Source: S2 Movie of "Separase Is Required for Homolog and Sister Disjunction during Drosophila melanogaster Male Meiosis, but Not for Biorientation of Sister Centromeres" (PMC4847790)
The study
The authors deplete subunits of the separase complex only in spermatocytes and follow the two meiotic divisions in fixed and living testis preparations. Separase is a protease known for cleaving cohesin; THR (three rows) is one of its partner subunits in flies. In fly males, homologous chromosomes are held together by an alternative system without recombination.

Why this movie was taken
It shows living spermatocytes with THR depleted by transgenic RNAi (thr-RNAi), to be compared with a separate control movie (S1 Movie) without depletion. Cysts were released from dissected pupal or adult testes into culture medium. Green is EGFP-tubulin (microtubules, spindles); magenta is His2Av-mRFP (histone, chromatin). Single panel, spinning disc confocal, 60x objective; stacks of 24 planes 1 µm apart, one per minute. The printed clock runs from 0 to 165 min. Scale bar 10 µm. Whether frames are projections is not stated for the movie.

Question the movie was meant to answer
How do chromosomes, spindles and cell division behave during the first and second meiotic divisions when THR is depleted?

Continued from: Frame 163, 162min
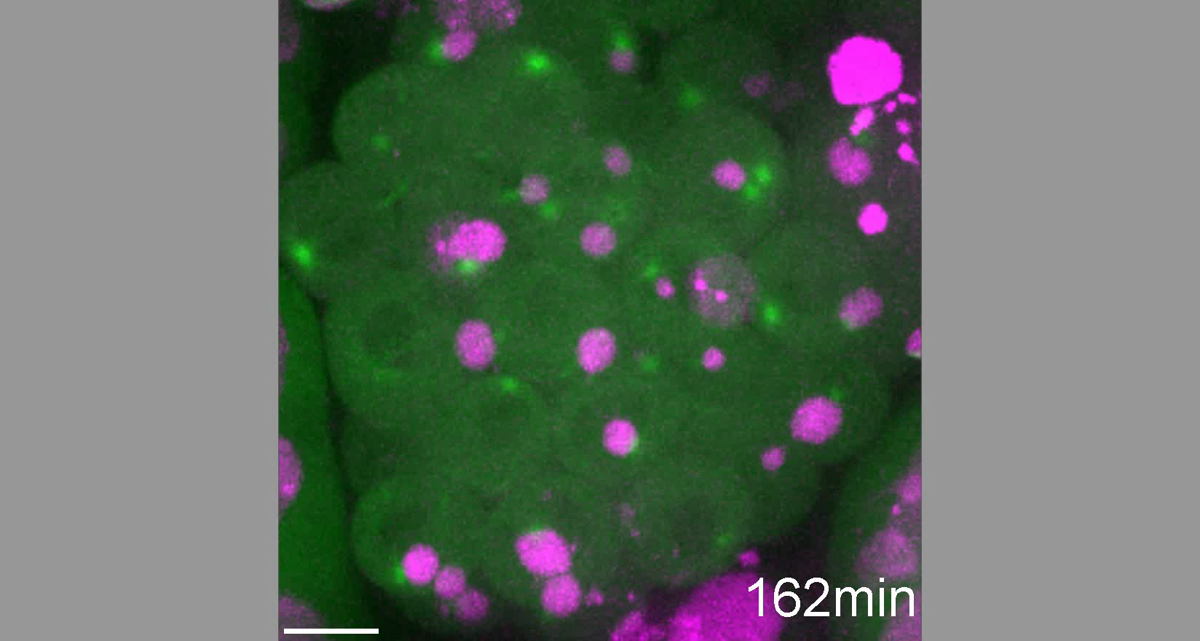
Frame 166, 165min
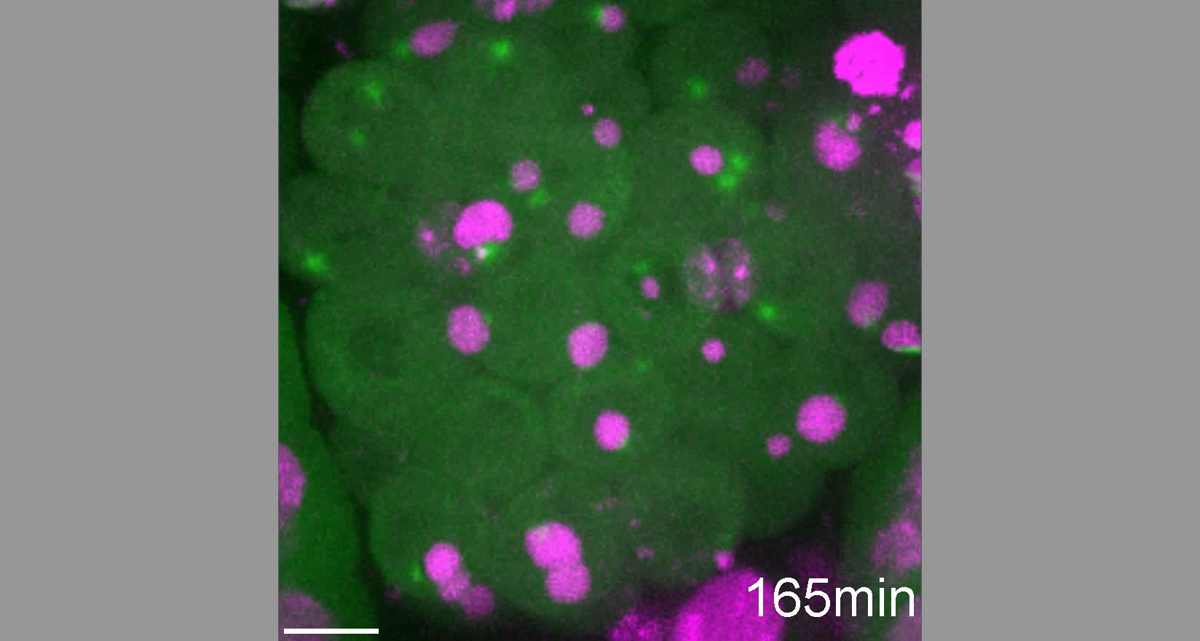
The spermatocytes stay in their post-meiotic state, with unequal, smooth nuclei and neither recondensing chromatin nor a new spindle. The upper-left cell's last midzone thread is no longer visible, consistent with its central spindle finishing disassembly. Its upper lobe now shows two separate tubulin foci, although one may simply have come into view as the cyst shifts. The late upper cell's doublet stays beside its nucleus, so basal-body docking remains unproven.

The large, dim nucleus near the cyst's centre develops a cleft at 164 min and looks two-lobed at 165, with one bright His2Av spot per lobe. It never condensed and has no spindle, so this is probably a folded nucleus or two overlapping nuclei, perhaps of somatic cyst cells, rather than division.

Overall, THR-depleted cells ran both spindle cycles and at least some cleavages without clean separation of homologs or, apparently, sisters. This fits separase being needed for both, although His2Av cannot identify which links persisted.

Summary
In fly spermatocytes, spindles pull on homologs in meiosis I and on sister chromatids in meiosis II, but each link must first be released. Here, THR-depleted cells entered meiosis I (0–8 min), gathered their bivalents, then drew the chromatin into bridging bands (from 15–20 min in the leaders) instead of two sets. Central spindles formed and constricted regardless (26–39 min), leaving daughters with unequal chromatin shares. These relaxed into smooth nuclei during interkinesis (about 48–82 min) while centrosomes separated. Envelopes became permeable again from 82–86 min, and the condensed chromatin often formed chains running between sister cells (96–105 min). In meiosis II, single chromatin clusters loosened without parting (112–119 min), then were stretched and constricted (122–136 min). By 147–165 min, unequal round nuclei remained, with no new spindles. The cell-cycle timer probably runs independently of chromosome separation, with exit roughly 30 min after envelope permeabilisation in both divisions, close to the 35 min reported for normal meiosis I up to telophase decondensation (PMC7529252).

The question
The movie answers most of it. Chromosomes fail to separate cleanly in meiosis I while spindle, centrosome and exit cycles continue (20, 39 and 53 min). Cytokinesis is clear in several meiosis I cells but only probable in meiosis II cells, without a membrane marker. Meiosis II also lacks clean separation (119–136 min), giving nuclei with projected areas from about 3 to 24 µm² at 165 min. In the control movie, two sets part within about 3 min in each division and late spermatid nuclei are mostly 12 to 25 µm², though that cyst is imaged at a later stage. This fits separase being needed for both homolog and sister separation; later work shows that separase must cleave the conjunction protein UNO for homologs to part (PMC7529252). However, His2Av cannot identify which links persist, and unresolved homologs complicate the second division. RNAi specificity still needs an independent test.

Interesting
1. Two daughters with almost no visible chromatin keep cycling. One splits its aster (76–80 min), separates its poles from about 2 to 12 µm (80–92 min) and reorganises microtubules (119 min) without a clear furrow; the other elongates (133–136 min) and probably cleaves (140–151 min). Centrosomes and shared cyst cytoplasm may suffice, as the centrosome-derived spindles of fusolo mutant secondary spermatocytes suggest (PMC317275). I am fairly confident, although chromatin could be missed, and the first has a tiny His2Av body; a DNA dye with deeper stacks and a Cyclin B reporter would test it.

2. Chromatin seems to link daughters through interkinesis, forming chains across their boundary (96–105 min) that keep it off-centre. Some links give way by about 110 min. This could mean that cleavage stalls around trapped chromatin. I am moderately confident; a membrane or ring-canal marker, chromosome-specific FISH and laser cutting of the chain would help.

3. Tubulin foci become doublets at the end of meiosis I (44–48 min) despite THR depletion, at a stage when the control's do too. In human cells separase has a role in centriole disengagement (PMC4191886), so flies may use another route here, or residual THR may suffice. Confidence is low to moderate, since foci are not centrioles; centriole markers and stronger depletion would distinguish these.

